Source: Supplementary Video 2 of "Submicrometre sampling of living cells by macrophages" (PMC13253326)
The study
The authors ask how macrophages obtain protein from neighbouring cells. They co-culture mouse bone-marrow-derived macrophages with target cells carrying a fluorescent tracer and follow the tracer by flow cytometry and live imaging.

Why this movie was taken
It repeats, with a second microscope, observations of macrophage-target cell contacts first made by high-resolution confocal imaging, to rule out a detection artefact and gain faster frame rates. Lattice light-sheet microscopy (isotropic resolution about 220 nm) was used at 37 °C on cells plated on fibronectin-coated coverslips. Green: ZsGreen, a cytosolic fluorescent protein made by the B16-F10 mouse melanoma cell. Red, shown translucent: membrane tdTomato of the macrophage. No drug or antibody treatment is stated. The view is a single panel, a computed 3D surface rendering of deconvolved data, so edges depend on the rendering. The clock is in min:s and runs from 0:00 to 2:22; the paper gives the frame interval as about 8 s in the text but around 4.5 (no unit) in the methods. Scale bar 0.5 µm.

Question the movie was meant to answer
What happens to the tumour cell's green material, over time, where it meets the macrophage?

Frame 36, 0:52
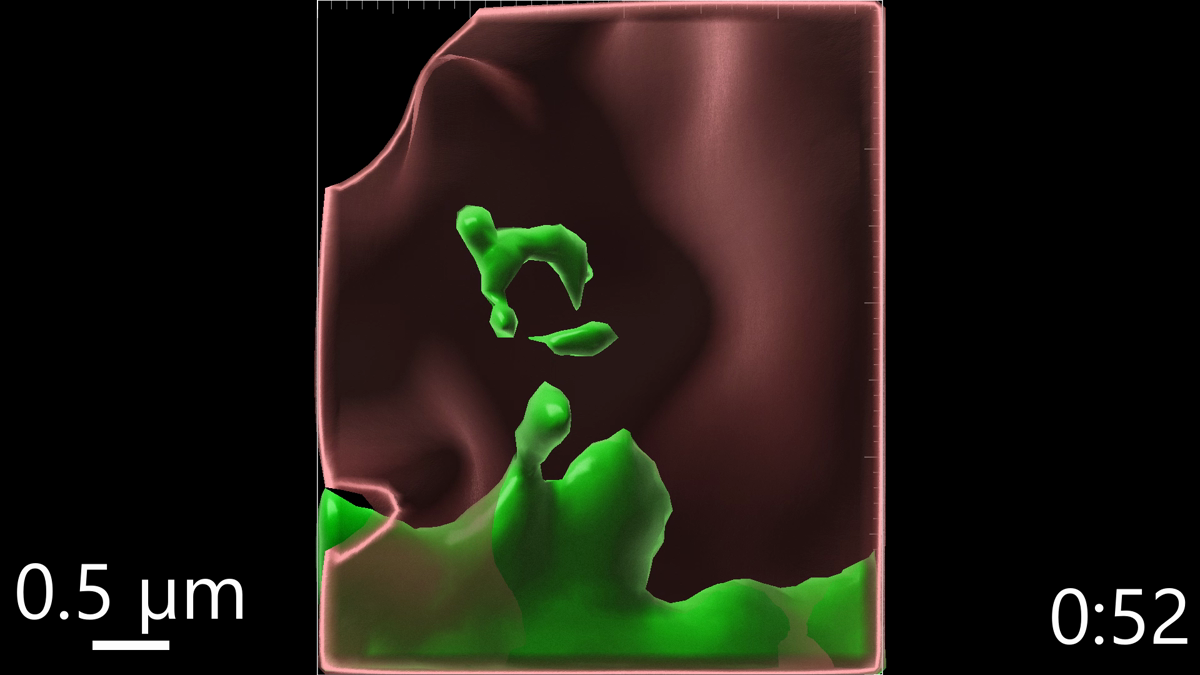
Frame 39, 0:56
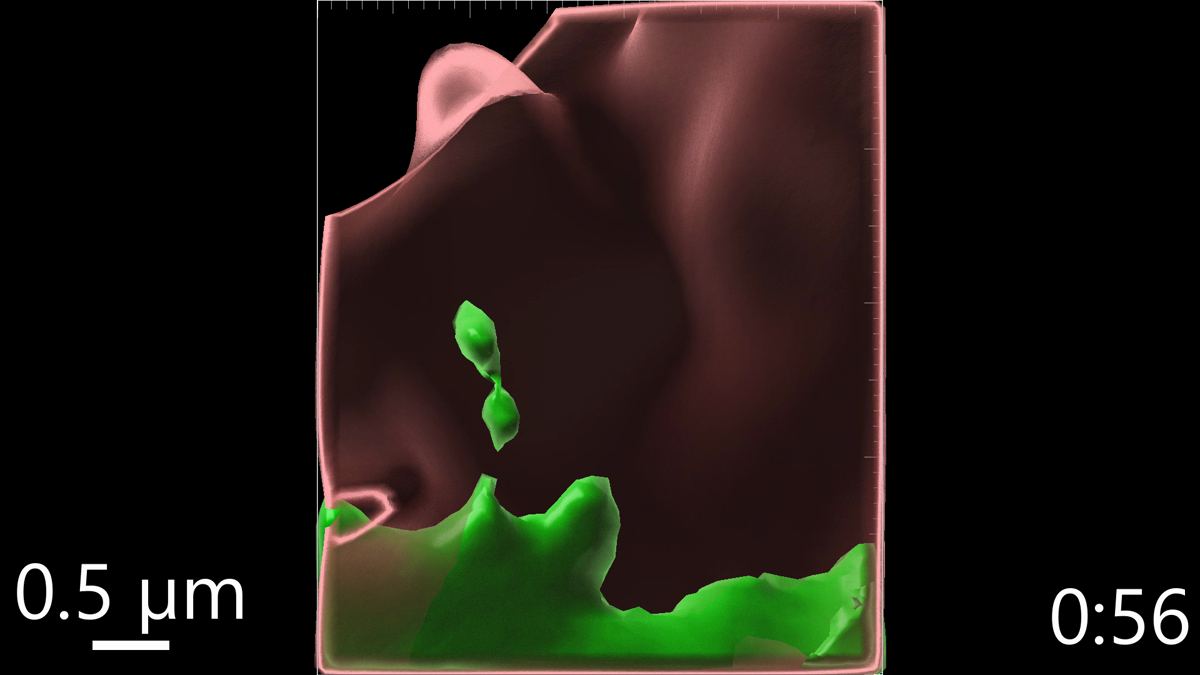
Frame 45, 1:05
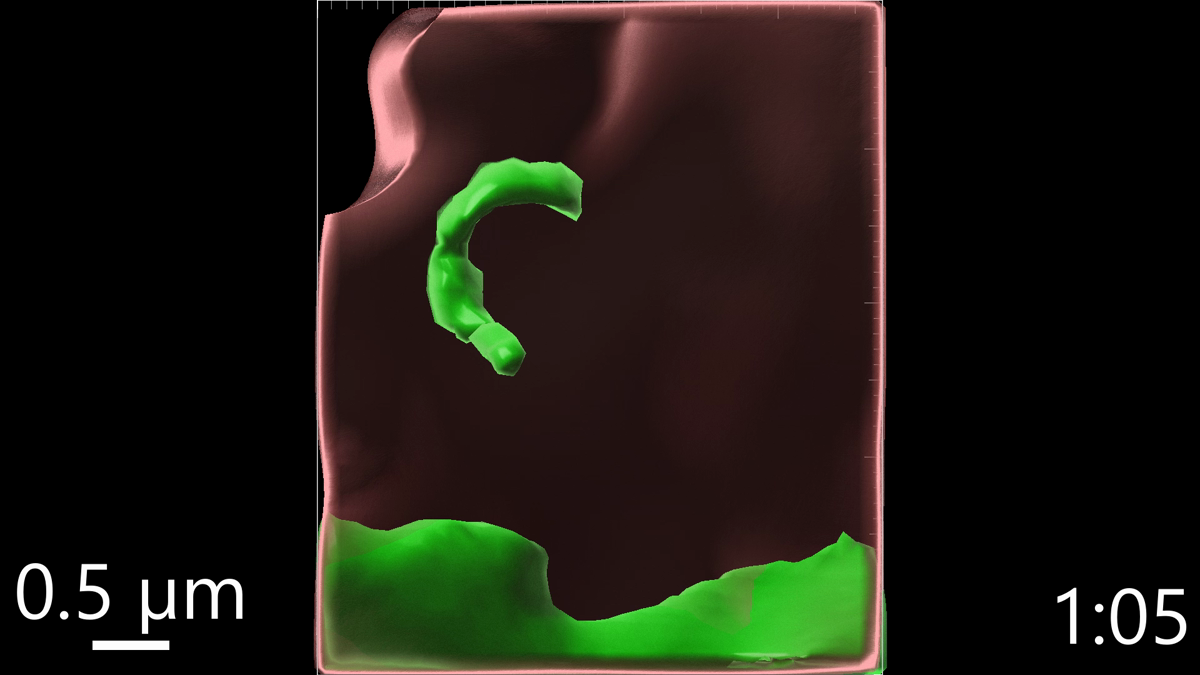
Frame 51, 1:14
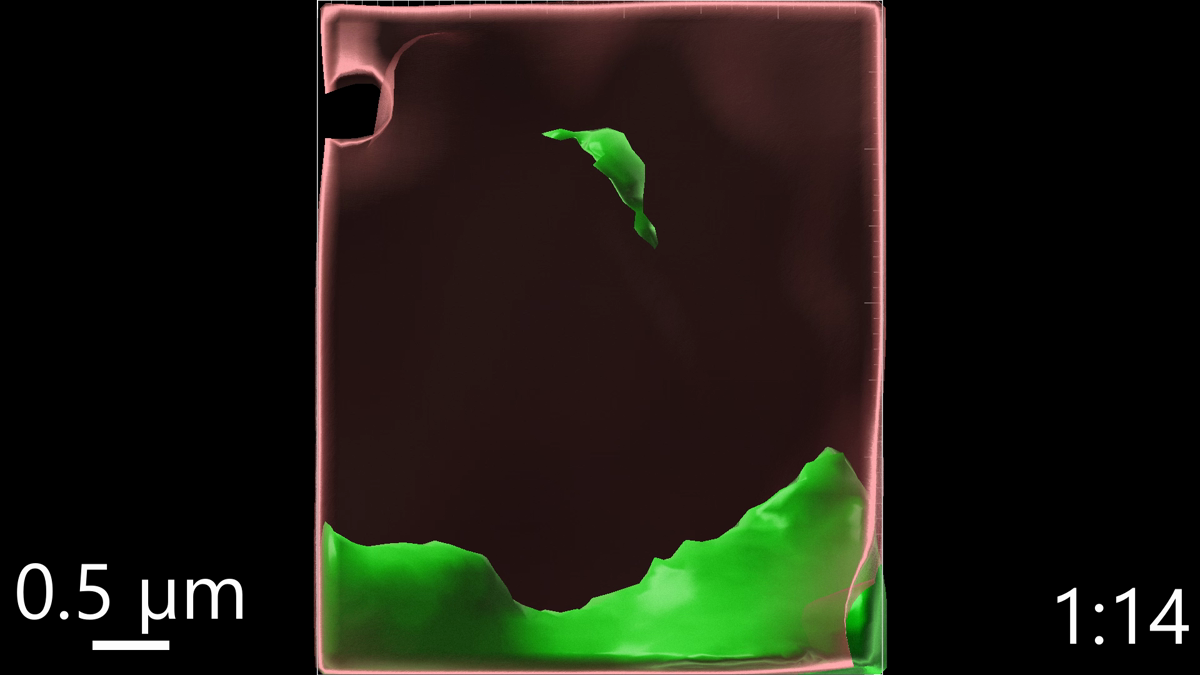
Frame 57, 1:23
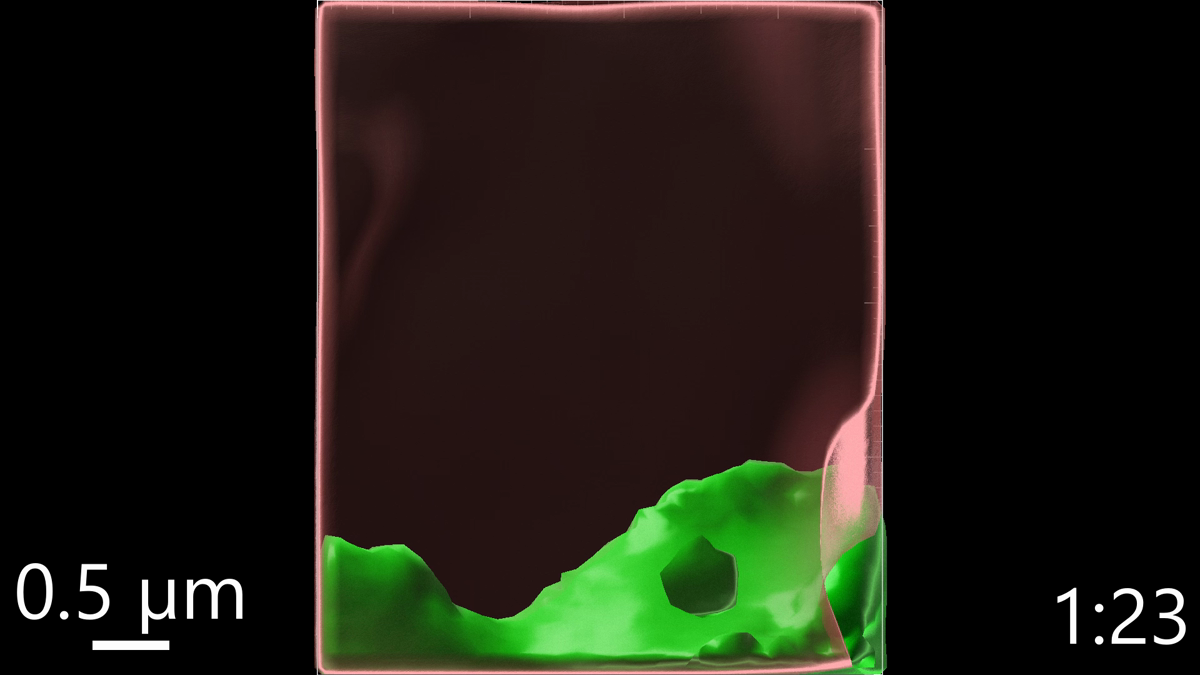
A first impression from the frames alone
Scattered fragments look like sectors of one ring that may be widening. The notes treat the loop (0:52), two pieces (1:01), arc (1:05), crescent plus spindle (1:10) and streak (1:14) as fragments that part, vanish and return. Placed together, most lie on a circle around nearly the same ZsGreen-free centre, and each curved piece bows outward from it. The streak at 1:14 fits the previously empty side. By my rough estimate from the frames, the radius grows from about 0.4 µm at 0:52 to about 0.6 µm at 1:05 and 0.65–0.7 µm at 1:14, while the centre shifts only a few tenths of a µm. Inference: tumour cytoplasm may form a thin shell or collar around one ZsGreen-excluding object, such as a swelling macrophage vacuole or macropinosome, or a tumour organelle carried in the bite. As it stretches, different sectors would drop below the surface threshold. That would explain pieces disappearing without digestion or transport. The lower bead at 0:56 does not fit the circle, and a flexible tube curling by chance remains possible.

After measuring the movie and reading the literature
Swallowed tumour material forms a brief broken ring
In one filmed event, bits of tumour-cell material inside a macrophage lie around one empty spot in five of six consecutive snapshots over about 22 seconds, like parts of a broken ring, but the movie does not show that the ring widens or that it surrounds anything.

The decisive tests cannot be run first or last: the movie is a computed surface in one projection, so depth, faint joining signal and the content of the hole are hidden. What follows concerns one event.

A thin finger of melanoma cytoplasm breaks off inside the macrophage at about 0:41. Over the next half minute its green signal appears as a loop, two beads, two pieces, a C, a crescent with a spindle, and a streak. The first reader proposed sectors of one ring, perhaps widening.

Six independent stacks carry this. In four, circles through the green have centres within 0.19 um; a fifth, 1:14, is 0.28-0.45 um away; the sixth, 0:56, fits no such circle. A shared centre nevertheless describes five of six better than chance, whether pieces or whole stacks are turned at random (residual 0.081 um against about 0.18, p=0.005). It survives inclusion of 0:56, correction for picking five of six (p=0.016), and removal of any one stack. Simulated rings are found in 6 of 6 trials, shuffled pieces in 0 of 6. One stricter test with 0:56 is weaker (p=0.036), and the two-piece stacks alone show nothing special.

The widening fails. Turned pieces give the same growth, 0.22 um per 11 s against 0.24 observed, and arc curvature has no secure trend (p=0.10). Rendered volume more than doubles between detachment and 1:05, all signal is missing at 1:19 and 1:23, and later pieces do not lie on a larger circle.

No red rim surrounds the hole, but this smooth surface shows no closed vesicles anywhere. In the only other movie 0 of 1 repeats it; pieces there touch or overlap a red-rimmed vesicle in projection in two stacks without looping, and its 30 s interval could miss the event.

The simplest account, inferred rather than seen, is a bent strip near the resolution limit whose parts drop in and out of the drawn surface. A second nip from the beaded stalk is a serious rival because it explains the added volume. A collar round a vacuole or organelle is about one in five.

The source prints the looped stack in Fig. 3d under 'Separation' without remarking on shape; its text has no ring, shell or tubule, and Extended Data Figs 2, 3 and 8 do not resolve one here. Papers opened describe submicron bites, puncta or double-membrane inclusions. What is left as new is a shared centre in five of six stacks of one event: unreported as far as these searches reach, and modest until raw voxels are examined.

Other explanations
(a) Collar or shell round a ZsGreen-free object (macrophage vacuole or tumour organelle), about 20%. Seen for: a hole in nearly the same place in 4 of 6 stacks, which a freely writhing strip need not give. In Video 1 a piece abuts or overlaps a red-rimmed vesicle in projection in 2 of the 10 post-separation stacks viewed enlarged (261, 361). Against: no red rim at the hole, though weak because Video 2's smooth surface shows no closed vesicle rim anywhere; the piece at 1:28 lies inside the expected circle and those from 1:36 to about 1:46 over 1 um away; widths do not thin steadily. Untested: what fills the hole.
(b) Separate fragments, including a second nip from the beaded stalk at 0:52-0:56, about 25%. For: extra volume, 0:56 lies nearer the tumour, six stacks only. Against: both nulls and shuffled controls, although these do not model pieces held together by crowding.
(c) Mainly rendering, deconvolution or bleach-matching, about 10%. For: amount flickers and is zero at 1:19 and 1:23. Against: two unbroken arcs well above resolution. Untested: surface threshold.

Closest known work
Nearest: PMC13253326 (source, opened): same event, one looped stack printed. Left as new: only that the pieces share a centre across 5 of 6 stacks of this one event.
PMC5964317 (opened by word search): microglial bites of 0.01-0.05 um3 in double-membrane inclusions; similar size, no ring in the passages read.
PMC12716991 (opened by word search): macrophages pinch off about 1 um bites set by cortical tension; no ring in passages read.
PMC3022012 (opened by word search): live trogocytosis of antibody-coated B cells as submicron puncta; no ring in passages read.
PMC4786427 (opened by word search): cytosol and bacteria pass between live cells; shape not treated in passages read.
PMC13143211 (opened by word search): in Dictyostelium small vesicles cluster round phagosomes; the reverse geometry of a cargo collar round a vesicle.
PMC7616836, PMC7984381, PMC9630563: not opened, leads only.

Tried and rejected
1. Radius growth as widening: the rotation null gives the same growth; arc curvature trend p=0.10.
2. Red vesicle rim at the hole: none, uninformative.
3. First colour mask hollowed pieces at bright edges and distorted skeletons and widths; replaced by filled masks. Only the two-piece test is quoted from it.
4. Later pieces on a larger circle: none at 1:28 or 1:36 to about 1:46.
5. Loops in Video 1: none; the one longer arc is a strip at frame 181.
6. Suspicion that the common centre came from dropping 0:56 or from the two clear arcs: not supported, since it survives all six stacks, best-5-of-6 correction and leave-one-out.

